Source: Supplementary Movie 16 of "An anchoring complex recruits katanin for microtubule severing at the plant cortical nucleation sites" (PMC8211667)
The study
The authors image fluorescently tagged proteins in living Arabidopsis thaliana cells, which lack centrosomes, to test what the proteins Msd1 and Wdr8 do where new microtubules form on existing ones at the cell cortex.

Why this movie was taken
It belongs to a set (Movies 16-18) on parallel, bundle-forming nucleation, in which a new microtubule forms alongside an existing one. It should show a wild-type cotyledon pavement cell. Microtubules (mCherry-TUB6) are shown in green; the GFP-tagged protein is shown in magenta, most likely Msd1a-GFP (the set also covers Msd1b-GFP and Wdr8-GFP, and the exact legend was not available). Single merged panel; the printed clock runs from -40 s to 66 s, one frame every 2 s. In the related movies, open and closed arrowheads mark absence and presence of the tagged protein, and yellow and white triangles mark microtubule plus and minus ends. Scale bar probably 2 µm.

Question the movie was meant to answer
Where and when, if at all, does the tagged protein appear relative to a microtubule forming alongside another?

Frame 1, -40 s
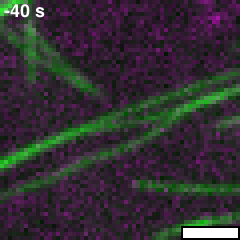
This pavement cell has no centrosome, so it builds its cortical array from scattered sites, mostly on the sides of microtubules already lying under the plasma membrane. Other work shows that γ-tubulin ring complexes, often recruited by augmin, template new microtubules there, either branching at roughly 40° or running parallel to the mother and thickening a bundle. The minus end stays at the nucleation site while the plus end grows away, and katanin can later free daughters. Msd1 and Wdr8 form a complex that associates with microtubule minus ends and γ-tubulin complexes elsewhere, so the experiment asks whether the tagged protein, probably Msd1a, marks a parallel nucleation site, and whether it arrives before or after the daughter appears.

At -40 s the cell already has potential mothers in place. Two roughly parallel microtubule tracks cross the field, linked by a fainter oblique segment. The mCherry-tubulin signal is stronger on the upper track to one side of this link and on the lower track to the other, probably because microtubules overlap there. Other microtubules end nearby, but one frame cannot reveal their polarity. The tagged protein forms no convincing focus on the central tracks; its scattered signal is close to noise, and the brightest patch lies away from them. I read this as a baseline before recruitment.

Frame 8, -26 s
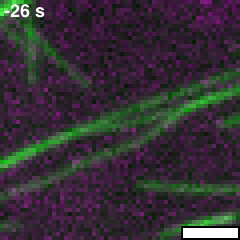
The cell is turning over microtubules near the central pair, but I see no sign yet of nucleation on the pair itself. The oblique bundle pointing toward the upper track loses polymer: its free end draws back by roughly half a micrometre, and between -32 and -30 s the remaining stretch dims and then thins to a faint strand. Probably one member of the bundle switched to shrinkage and depolymerized, leaving a partner behind. The fast loss suits a plus-end catastrophe better than slow minus-end treadmilling, although lateral movement or a slight focus change could contribute. Tubulin released this way rejoins the soluble pool.

The two central tracks persist, so the potential mothers remain stable over these 14 s. Tagged protein gives only isolated flecks along the lower track, no stronger than the flicker elsewhere, and none that holds its place between frames. Recruitment is therefore still not detectable, and the pre-nucleation baseline holds.

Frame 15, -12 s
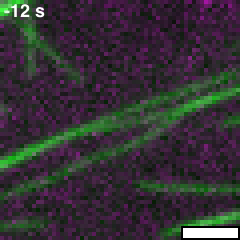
The cell keeps remodelling the array around the central pair, with growth and loss running side by side, but the pair still shows no clear daughter. Near the lower-left margin, a faint microtubule lengthens by roughly 1 µm in 14 s, about 4 µm/min. That is a typical speed for a growing cortical plus end, so this end is probably adding tubulin. The lower-right bundle also advances slightly and leaves the field.

The bundle member that began shrinking earlier probably finishes its collapse. Its last visible stretch, now beyond the short branch that crosses the bundle, is gone by -22 s. The loss has travelled more than 3 µm along its course in about 12 s, roughly 15 µm/min, which strengthens the reading of a plus-end catastrophe. The surviving strand loses only about 0.3 µm in this interval, and the short branch about as much. Such slow shortening could be minus-end treadmilling, although small lateral shifts could contribute.

The mCherry-tubulin signal varies along the central tracks, but no new end advances steadily there. The tagged protein likewise forms no focus that holds its place, so recruitment remains undetected at -12 s; a few molecules could still hide in the noise.

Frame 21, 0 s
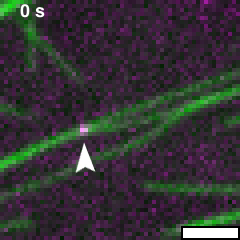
The cell has now recruited the tagged protein, probably Msd1a, to one spot on the side of the upper microtubule track. The signal is at most a hint at -6 s, becomes distinct at -4 s, and is strong at -2 and 0 s. It stays within about a pixel of the same place, just before the oblique link diverges, so this is no longer flicker. No spot slides in along the track, which favours capture from the cytoplasm, although 2 s sampling could miss rapid diffusion.

The cell also shows the first sign of a daughter at 0 s: mCherry-tubulin signal rises over the 0.3 to 0.4 µm just ahead of the focus, on the link side only. At -4 s there is no such rise, and at -2 s any rise is confined to the focus itself, where some of it could leak from the bright tag. Recruitment therefore leads detectable polymer by about 4 s, a short enough lead that a daughter too short to resolve could have begun with it. A γ-tubulin complex may have docked with the protein, but that is unlabelled here.

Elsewhere, a faint microtubule enters from the left margin and reaches about 1 µm, probably by growth, while the earlier lower-left grower stops and shortens by about 0.4 µm.

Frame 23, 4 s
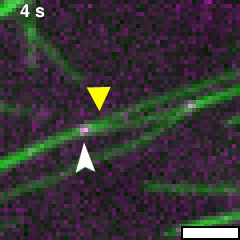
The cell has begun building a daughter microtubule from the site holding the tagged protein, likely Msd1a. At 2 and 4 s, the mCherry-tubulin signal brightens further on the link side of the focus and reaches farther from it, while the mother on the other side of the focus does not change. This one-sided gain stands well above flicker and agrees with the authors' plus-end mark, about 0.5 µm away and advancing about a pixel in 2 s. Growth along the mother's axis fits parallel nucleation.

The tagged protein holds its place within about a pixel as the marked end moves away, as expected at a fixed minus end and not at a growing tip. It became distinct about 6 s before this end was marked, but at cortical growth speeds 0.5 µm takes several seconds. The daughter may therefore have started, unresolved, close to the time of recruitment.

A second, weaker spot appears at one place on the lower track at 2 s and strengthens at 4 s, beyond where the oblique link joins and about 4 µm from the first, and could be another recruitment. The lower-left microtubule nearly disappears, probably by depolymerizing.

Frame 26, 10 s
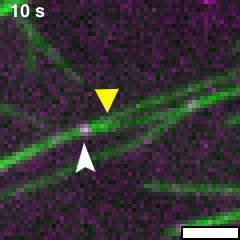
The cell is now extending the daughter along its mother, so parallel nucleation is better supported than at 4 s. The mCherry-tubulin signal strengthens from the tagged-protein focus toward the link, as expected when a second polymer overlaps the first. The authors' plus-end mark advances about 0.3 µm in 6 s, roughly 3 µm/min and typical of cortical plus-end growth, though the tip itself is hard to separate from the bundle.

The tagged protein, probably Msd1a, stays fixed at the opposite end, consistent with a complex retained at the minus end after nucleation; its slight dimming at 10 s is within flicker. Running this growth rate backward puts the daughter's start near -7 s, close to the first hint of recruitment. Recruitment may therefore barely precede nucleation, and the visible lead may be mostly detection delay.

The lower-track spot also persists through 10 s, though weaker, favouring real binding. No advancing end is evident there, so it could mark an existing minus end.

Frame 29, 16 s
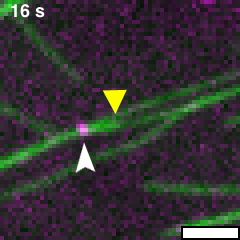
The cell keeps elongating the daughter along its mother. The mCherry-tubulin signal between the tagged protein and the fork is now stronger and more continuous, and the authors' plus-end mark has moved another 0.3 µm or so in 6 s. That matches the earlier rate of about 3 µm/min, so steady tubulin addition is more likely than flicker. The daughter spans roughly 1.2 µm, but the fork obscures whether it follows the upper track or the link.

The tagged protein, probably Msd1a, holds its place and is brightest at 16 s. It has stayed about 20 s, so it acts as a lasting minus-end component here and not just a trigger for initiation; the brightening could mean more molecules or flicker. The lower-track spot persists to 14 s, then weakens.

Nearby, a short branch about 1 µm long vanishes by 14 s, probably by catastrophe. The faint left-hand microtubule reaches the mother behind the focus, probably by growth, too far back to explain the daughter's signal.

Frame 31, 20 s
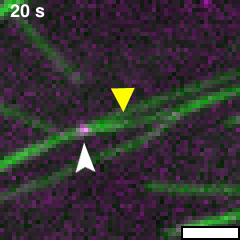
The cell keeps adding tubulin to the daughter's far end: the authors' plus-end mark advances about 0.3 µm in 4 s, in two even steps. That is about 4.5 µm/min, slightly faster than before, but a one-pixel error in placing the tip could account for the difference. The daughter now spans roughly 1.4 µm. The strong mCherry-tubulin signal reaches a little farther into the fork and lines up somewhat better with the oblique link than with the upper track, so the daughter may be following the link; the two still overlap too closely to decide.

The tagged protein, probably Msd1a, remains at the original site. Its dimming at 20 s is comparable to earlier flicker, so it is not evidence of release. The lower-track site has lost its protein: the spot that held one place from about 2 to 14 s and faded at 16 s is undetectable at 18 and 20 s. That binding was real but lasted only about 14 s, with no daughter visible there, so recruitment alone need not produce a detectable microtubule.

Elsewhere, the strand left by the early shrinkage has a nearly stationary end, where weak tagged signal appears at 18 and 20 s. If it persists, that end could be a minus end; two frames cannot exclude noise.

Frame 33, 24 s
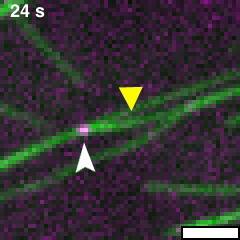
The cell continues to lengthen the daughter: the authors' plus-end mark advances another 0.3 µm or so in 4 s, about 4 µm/min, with no pause or catastrophe. The mark puts the daughter at roughly 1.7 µm, but its tip is probably farther on. The mCherry-tubulin signal along the oblique link is raised continuously to about 2 µm from the focus at 24 s, roughly 0.3 µm beyond the mark, and it has advanced at least as fast as the mark since 20 s. This favours the daughter following the link.

The tagged protein, probably Msd1a, is bright again at 22 and 24 s at the same site, so its dip at 20 s was not release. It has now stayed about 28 s, and the minus end it marks shows no sign of detaching or treadmilling. At the lower-track site, where the protein was lost after 16 s, nothing is detectable at 22 s, but a weak signal returns at 24 s.

The weak tagged signal at the end of the early-shrinking strand is gone by 24 s, so it gives no support for a minus end there. The faint left-hand microtubule no longer reaches the mother at 24 s, perhaps because it has begun to shorten.

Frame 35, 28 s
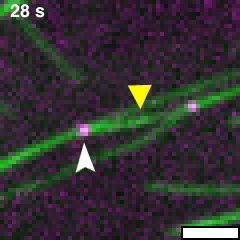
The cell is loading the tagged protein, probably Msd1a, onto the lower-track site for a second time. The signal that returned at 24 s strengthens in place through 26 s to a compact focus at 28 s, brighter than before. It sits within about a pixel of the spot that was occupied from about 2 to 16 s and empty from 18 to 22 s. Return to the same place suggests a persistent feature of the bundle, such as a minus end or a docked nucleation complex, that the protein can leave and rejoin. The mCherry-tubulin signal was already stronger on the far side of this site and no new end advances from it, so an existing minus end is plausible and a nucleation not yet visible remains possible.

The first daughter keeps growing: its marked plus end advances about 0.3 µm in 4 s, to roughly 2 µm from its tagged, stationary minus end. The brightest tubulin now runs along the link, separate from the upper track, and extends about 0.3 µm past the mark, strengthening the case that the daughter follows the link.

The faint left-hand microtubule shrinks back almost to the margin, losing roughly 1.4 µm in 4 s, about 20 µm/min, which suggests catastrophe.

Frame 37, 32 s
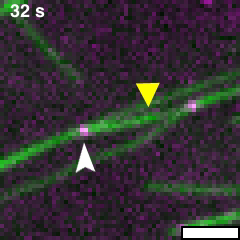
The cell keeps elongating the daughter steadily, and its tip is now closing on the lower track. The authors' plus-end mark moves about 0.3 µm in 4 s, near 4 µm/min, to roughly 2.3 µm from the tagged minus end. The end of the strong mCherry-tubulin signal on the oblique link advances by a similar distance, so the growth reading rests less on the mark alone and the link is the more likely path. Growing along an older polymer would thicken this bundle.

The tagged protein, probably Msd1a, holds its place at the first site; its slight dimming at 32 s is within flicker. The second focus also stays put, which confirms stable binding. It sits where the lower track steps to stronger tubulin signal, a step already present before the focus strengthened, and no end moves away. That favours an existing minus end over fresh nucleation, although a hidden daughter remains possible.

The faint left-hand microtubule has now disappeared, consistent with completed depolymerization.

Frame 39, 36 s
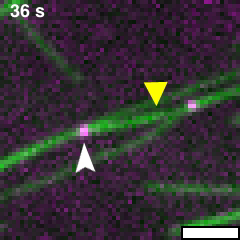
The cell has extended the daughter to the place where the oblique link merges with the lower track, with no pause. The authors' plus-end mark advances another 0.3 µm or so in two even steps, about 4 µm/min, and the strong mCherry-tubulin signal on the link lengthens with it. That signal led the mark by about 0.3 µm earlier and leads by less now, so the tip has probably slowed somewhat from its pace at 20 to 30 s. The daughter now spans roughly 2.6 µm. In other work, a cortical microtubule that meets another at less than about 40° usually turns to grow alongside it instead of collapsing (PMC4715342). The link joins the lower track at such an angle, so the daughter will probably continue along it.

The tagged protein, probably Msd1a, is bright at the original site, now about 40 s after it became distinct, so the minus end remains anchored while the polymer lengthens only at its far end. The second focus dims at 34 s and recovers in place by 36 s, which is flicker and not release. It lies about 1.3 µm ahead of the daughter's tip, too far for the daughter to have recruited it.

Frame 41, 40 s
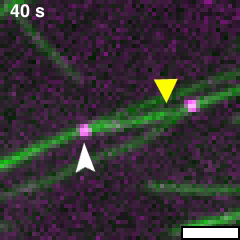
The cell carries the daughter into the merge with the lower track, with no pause or catastrophe on meeting it. The authors' plus-end mark advances nearly 0.4 µm in 4 s, slightly faster than before but within a one-pixel placement error. The end of the strong mCherry-tubulin signal also moves forward, by roughly 0.25 µm. The daughter now spans about 3 µm, and its course stays in line with the older polymer, which supports bundling, although the tip is now harder to separate from the lower track.

The tagged protein, probably Msd1a, remains at the daughter's origin, so the minus end is still anchored. At the second site its signal becomes larger and stronger at 38 s and stays so at 40 s, so more molecules have probably bound. The tip is still about 1 µm short of this focus, with weaker tubulin signal between them, so contact cannot explain the gain. No new end emerges there, leaving an existing minus end the likelier reading.

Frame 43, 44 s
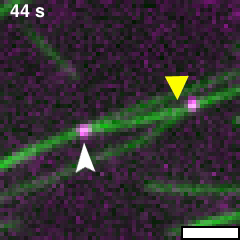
The cell now runs the daughter along the lower track, bundled with the older polymer and still growing. The authors' plus-end mark advances about 0.4 µm in two similar steps, near 6 µm/min, and the strong mCherry-tubulin signal extends with it, partly filling the weaker stretch before the second focus. The daughter spans about 3.4 µm. Because the previous interval was also somewhat fast, growth may have quickened since the merge; each step is only one or two pixels, so placement error could still explain it. Either way, meeting the older polymer has not caused a pause or catastrophe.

The tagged protein, probably Msd1a, stays at the daughter's origin about 48 s after becoming distinct, with only flicker-sized changes. The second focus also holds its place, now about 0.7 µm ahead of the tip. It neither moves toward the tip nor disappears, consistent with a separate anchored minus end that the daughter may soon grow past.

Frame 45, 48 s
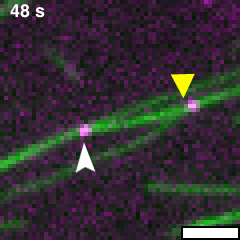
The cell keeps adding tubulin to the daughter, but at a more ordinary pace: the authors' plus-end mark advances about 0.25 µm in 4 s, near 3.5 µm/min. The faster growth at 44 s was therefore brief or a placement error, not lasting acceleration after bundling. The mCherry-tubulin signal now fills much of the weaker stretch before the second focus, and the daughter spans roughly 3.6 µm. The tagged protein, probably Msd1a, remains at its origin. The second focus also stays put, about 0.5 µm ahead of the tip.

The strand left by the early shrinkage now depolymerizes from its end farther from the central pair, losing about 1 µm in 4 s (roughly 15 µm/min). Such speed suggests plus-end catastrophe, while the nearer end barely moves and carries weak tagged signal in successive frames. That revives the minus-end reading I set aside at 24 s, although the signal is close to noise.

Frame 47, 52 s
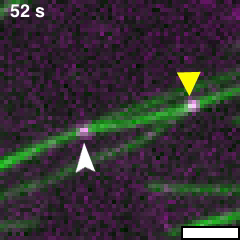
The cell has grown the daughter up to the second tagged-protein focus. The authors' plus-end mark advances about 0.25 µm in 4 s, again near 3.5 µm/min, and the daughter now spans roughly 3.9 µm. The mCherry-tubulin signal now overlaps the near edge of the focus, which neither moves nor weakens. The tip has so far neither displaced nor carried off this protein, as expected if it is anchored at another microtubule's minus end. Beyond it the track was already bright, so the tip will be harder to follow. The tagged protein, probably Msd1a, looks dimmer at the daughter's origin at 52 s, but similar dips have recovered.

The strand left by the early shrinkage finishes depolymerizing: its far end retreats by another 1 µm by 50 s while its near end holds, and the remainder is gone by 52 s. This strengthens the plus-end catastrophe reading. Weak tagged signal at the near end disappears with the polymer, but it was too close to noise to establish a minus-end complex.

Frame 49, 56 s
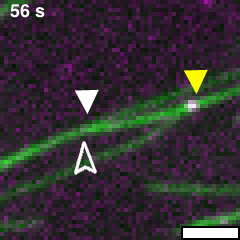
The cell has lost the tagged protein, probably Msd1a, from the daughter's origin: the focus weakens at 54 s and is undetectable at 56 s, about 60 s after it became distinct. The dimming I treated as flicker at 52 s may have been the start of this loss. The second focus stays bright, so focus drift or general bleaching is unlikely, though one blank frame cannot exclude a brief dip.

The authors now mark a minus end within about a pixel of the old site. In other work, katanin frees daughters from nucleation complexes (PMC10095862), so the protein may have left as the daughter detached. Katanin is unlabelled, and the mother's mCherry-tubulin signal hides any gap, so release is still a guess. Steady retreat of the minus end would support it.

The marked plus end still advances about 0.25 µm in 4 s, making the daughter roughly 4 µm long. It is now level with the second focus, which stays put, so that protein has not stopped the tip from reaching it and does not travel with it.

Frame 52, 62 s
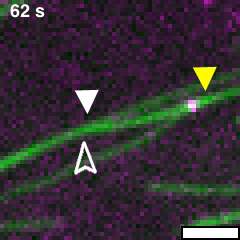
The cell has kept the tagged protein, probably Msd1a, off the daughter's origin for four consecutive frames, so the loss at 56 s was real and not a brief dip. The second focus stays in place and is, if anything, stronger, which argues against bleaching or defocus and shows that the two sites lose protein independently. The authors' minus-end mark has not moved, so the steady retreat that would support release is not visible. At the slow rates known for cortical minus-end treadmilling, 6 s would give less than one pixel, so detachment is neither supported nor excluded.

Losing the protein has not affected growth: the marked plus end advances about 0.35 µm in even steps, near 3.5 µm/min, making the daughter about 4.2 µm long. The mCherry-tubulin signal strengthens just past the second focus, consistent with the daughter overlapping the older polymer there.

Near the lower-left margin, a faint microtubule lengthens by roughly 0.7 µm, probably by plus-end growth.

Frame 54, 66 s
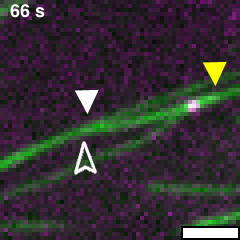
The cell is still elongating the daughter at the end of the movie, about 10 s after its origin lost the tagged protein, probably Msd1a. The authors' plus-end mark advances about 0.4 µm in two even steps, near 6 µm/min, and the strong mCherry-tubulin signal past the second focus lengthens with it. The faster pace is within placement error; the average since the estimated start is just under 4 µm/min. The daughter is now about 4.6 µm long.

The origin remains empty and the minus-end mark fixed, so the movie ends without showing release or treadmilling. The second focus persists although the tip has passed it, consistent with a separate anchored minus end.

For this one event, then, the protein arrived just before a daughter was detectable, stayed at its minus end for about a minute, then left without stopping growth. That fits a role at the nucleation site, but localization alone cannot show that the protein is required.

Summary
This pavement cell builds its cortical array without a centrosome, starting new microtubules on the sides of older ones. In other work, γ-tubulin complexes template them and hold their minus ends while plus ends grow. From -40 to about -8 s, nearby microtubules grew and shrank, but the central pair persisted without a stable focus of tagged protein, probably Msd1a. The protein was at most hinted at by -6 s, became distinct on the upper track at -4 s and then stayed put. From 0 s, mCherry-tubulin signal strengthened on one side of this site and spread away from it, consistent with a daughter growing along the older bundle at about 4 µm/min. The daughter followed the oblique link, merged with the lower track near 36-40 s, reached a second tagged focus at about 52-56 s and grew past it. The protein weakened at the origin at 54 s and was undetectable from 56 s. The daughter kept growing, reaching about 4.6 µm at 66 s.

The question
The tagged protein appears at the daughter's origin, just before the daughter becomes detectable. It is distinct from -4 s, whereas new tubulin signal beside it is first clear at 0 s and the authors first mark the plus end at 2 s. It then stays at the minus end as the plus end moves away (10, 28 and 48 s) and is absent from 56 s through 66 s. The movie answers clearly where the protein sits and how long it stays, but only partly its timing relative to nucleation. Extrapolation puts the daughter's start near -7 s, with an uncertainty of several seconds, so a short daughter hidden in the bundle may have coincided with recruitment. One event cannot show that the protein is required.

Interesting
First, the lower track has a second site that the protein occupies twice: weakly from about 2 to 16 s, not detectably from 18 to 22 s, then strongly from 24-28 s to the end, even as the daughter passes it. No separate daughter is evident. The site could be an existing minus end or a hidden nucleation complex that the protein leaves and rejoins. The return to one place is fairly certain; its meaning is not. Imaging γ-tubulin and a plus-end marker such as EB1 would distinguish these.

Second, the first site loses its protein after about 60 s, while the minus-end mark stays fixed for the remaining 10 s and growth continues. In Movie 17 of the same set, the tagged protein also leaves the origin, and the authors' minus-end mark then moves only about 0.2 µm in the first 10 s but more than 1 µm within 50 s. The present movie may therefore simply end too soon to show release. The loss is clear, the link to release a guess. Longer imaging with labelled katanin and γ-tubulin, and in katanin mutants, would test it.

Third, the free end of a microtubule below the pair retreats about 0.4 µm over the movie, mostly before about 20 s at roughly 0.3 µm/min and more slowly afterwards, without a lasting focus. It may be an uncapped minus end that treadmills intermittently. My confidence is moderate, because lateral shifts could contribute; photobleached marks on the polymer would separate end loss from sliding.

